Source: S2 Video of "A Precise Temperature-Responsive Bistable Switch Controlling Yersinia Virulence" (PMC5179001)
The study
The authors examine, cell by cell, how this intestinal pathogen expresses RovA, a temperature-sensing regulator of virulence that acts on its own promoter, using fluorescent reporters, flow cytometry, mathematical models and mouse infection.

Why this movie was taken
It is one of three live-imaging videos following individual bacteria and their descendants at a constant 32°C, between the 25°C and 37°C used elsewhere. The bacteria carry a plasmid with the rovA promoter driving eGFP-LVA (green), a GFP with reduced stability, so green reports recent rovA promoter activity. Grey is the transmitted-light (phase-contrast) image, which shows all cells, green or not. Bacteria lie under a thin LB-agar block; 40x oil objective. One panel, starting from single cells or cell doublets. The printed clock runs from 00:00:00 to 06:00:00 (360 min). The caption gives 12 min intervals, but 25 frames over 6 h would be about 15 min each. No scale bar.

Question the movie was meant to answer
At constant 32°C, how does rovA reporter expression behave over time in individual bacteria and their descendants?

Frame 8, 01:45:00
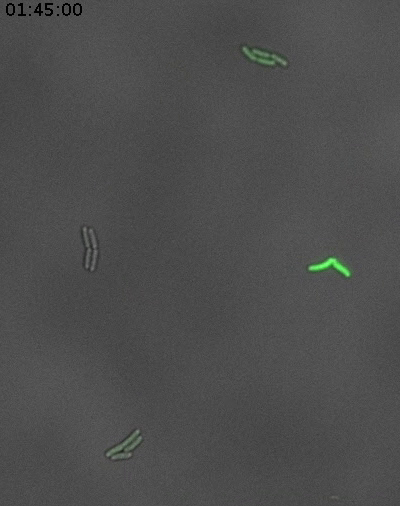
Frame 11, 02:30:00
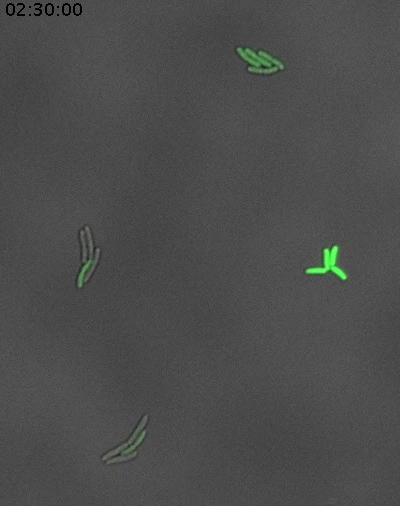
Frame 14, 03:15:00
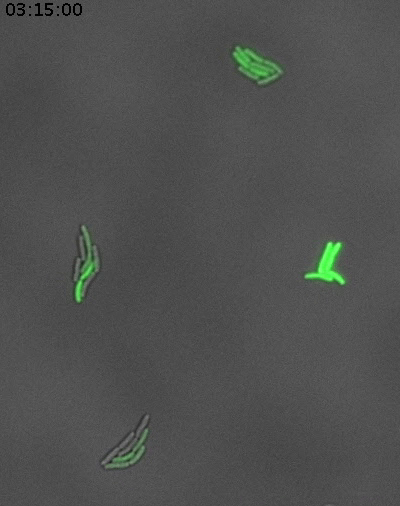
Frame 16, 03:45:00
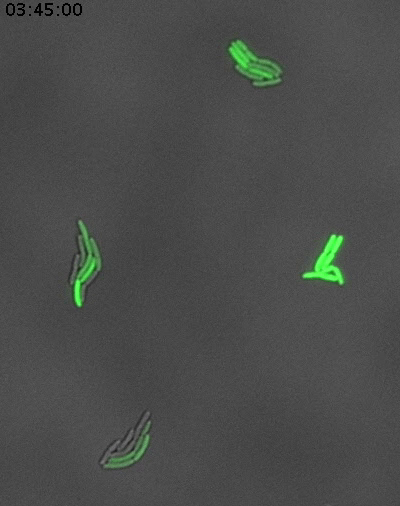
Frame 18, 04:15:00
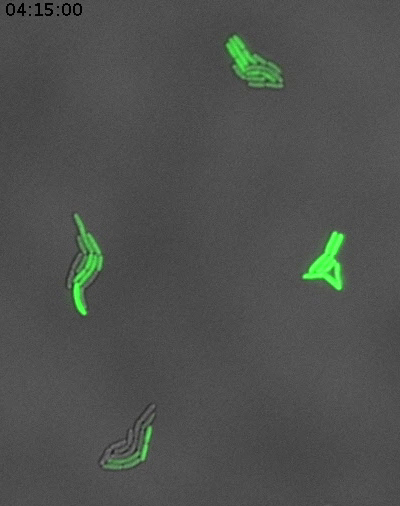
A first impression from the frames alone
A slow rise and fall lasting several generations and shared by most relatives. Seen in frames: nearly the whole family climbs from about 01:30, is brightest near 04:00-04:30, and then drains to weak signal except at one edge and in a few core cells. Inference: cells separated for two or more divisions rise and fall partly in step, which looks more like an inherited pulse than a lasting ON state or independent coin flips. A delayed repressor (for example the known rovA repressor RovM), drifting plasmid dose, or a changing medium could each give this shape.

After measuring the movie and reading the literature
One bacterial family brightens, then mostly fades
In 1 of 8 filmed families of a gut pathogen, nearly every descendant of one dim cell lit up a virulence-regulator reporter over about four hours and most lost it within the next 90 minutes, more nearly together than independent chance switching predicts, but a shared change in the field is not ruled out.

What cannot be settled comes first. No constitutive reporter, regulatory mutant or repeat on this pad was filmed, so the cause of the rise and fall is untested, and kinship cannot be separated from position.

The event itself is real, in one family. In the top colony, mean green climbs from 5 at 0:45 to 65 at 4:00-4:30 and drops to 20 at 6:00; total green halves while the colony grows, so this is loss and not only dilution. At 4:30, 14 of 14 cell segments inside the colony are lit; at 6:00, 18 of 21 are dim and 3 remain lit. A second mask gives 10 of 12 lit, then 16 of 19 dim. Glow from neighbours and focus do not explain it.

The fall is closer to joint than independent switching at the paper's 2-3 h would give (P = 0.0005-0.011, crude). That went against my first reading and supports the first reader. But it is not one clock: traced cells peak from about 3:00 to 4:45, heights differ about threefold, and some edge and core cells stay bright.

A shared change is present. All four families slow their growth late, doubling in 144-164 instead of 80-97 minutes, and the other three dim by 17-45%. It is not the whole story, because from 4:30 to 5:15 the top family loses 38% while left and right hold. Yet the ON fraction is steep around 32 C (Fig 1D), RovM overexpression removes ON cells (Fig 5), and RovM rises post-exponentially. A small local shift in warmth or nutrients remains a serious rival.

The other movies do not repeat the near-joint fall: 0 of 2 movies, 1 of 8 families overall. S1's mean rises and falls, but there one branch goes dark and multiplies while about three bright segments persist. In S3, two families end 60 of 73 and 94 of 95 bright, and one stays 78 of 78 dark.

The paper already reports reversible switching and shows an OFF-ON-OFF family in Fig 1E. The nearest outside paper opened is the E. coli mar lineage study, where relatives share promoter state for generations. What is left is one counted family whose members fall nearly together.

My reading, about 48%: inherited, reversible rovA switching sharpened by a shared late dimming. A pad change as main cause is about 30%, a built-in family-wide transient about 17%. Filming Prho-egfpLVA and rovM mutant cells on the same pads would decide.

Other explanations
1) Shared or local change on the pad (nutrient, light dose, small warming), about 30% as main cause. For: 4 of 4 families slow and dim late; nearly joint fall; ON fraction is steep near 32 C, about half at 32, a quarter at 33, almost none at 34 (Fig 1D); RovM overexpression abolishes ON cells at 32 C (Fig 5E) and RovM is highest post-exponentially. Against: top fell 38% while left and right held. S1 falls without slowing, but in a different pattern. 
2) Family-wide transient with a built-in delayed repressor (RovA's low-affinity site or RovM), about 17%. For: graded rise and fall in nearly all segments, more joint than independent switching; both feedbacks exist. Against: seen in 1 of 8 families; 2 of 3 S3 families do not fall within 348 min; peaks spread over about 105 min. Correction to my first version: at 32 C the rovM mutant is about all ON (Fig 5C), and its bimodality moves to 34-36 C, so it does not argue against a RovM role. 
3) Plasmid loss or dose, about 3%. Against: carbenicillin in the pad; nearly all branches fall together. 
4) Bleaching, focus or display, about 2% as main cause. Against: neighbours hold in the same frames, phase contrast steady. May add to the shared dimming.

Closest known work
PMC5179001 (source, opened in passages): same promoter, reporter and temperature; reports reversible switching and an OFF-ON-OFF family. Left over: a count showing that one family falls nearly together. 
PMC10359894 (opened in passages; nearest outside paper): E. coli mar promoter, relatives in a subtree share promoter activity for several generations at intermediate inducer. Same: inherited promoter state in microcolonies. Different: induced operon, measured with many lineages; my case is one family with a rise and a fall. 
PMC13578229 (opened in passages): mixed positive/negative feedback can give switching, pulsing or a single response pulse in B. subtilis; no Yersinia passage returned. 
PMC5295817 (opened in passages): EPEC per switch, memory over many generations, much longer. 
PMC5428675 (opened in passages): RovM nutrient and growth-phase control, bulk. 
PMC6298763, PMC3158067: abstracts only, Cpx stress lowers rovA. PMC7002133 (flagellar pulses): could not be opened.

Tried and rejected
Pure dilution: rejected, total green halves. Halo as source of dim cells' rise: mostly rejected beyond 6 px. Focus loss: rejected. Purely field-wide cause: not enough alone for 4:30-5:15, not rejected as a local cause. Independent OFF switching at 2-3 h: disfavoured by the segment count, with crude assumptions. My earlier use of S1 as a repeat: narrowed, since S1 is a dark branch growing while about 3 bright segments persist. Production-rate estimates rest on assumed half-lives and are not used. Full tracking and formal kin correlation not done.

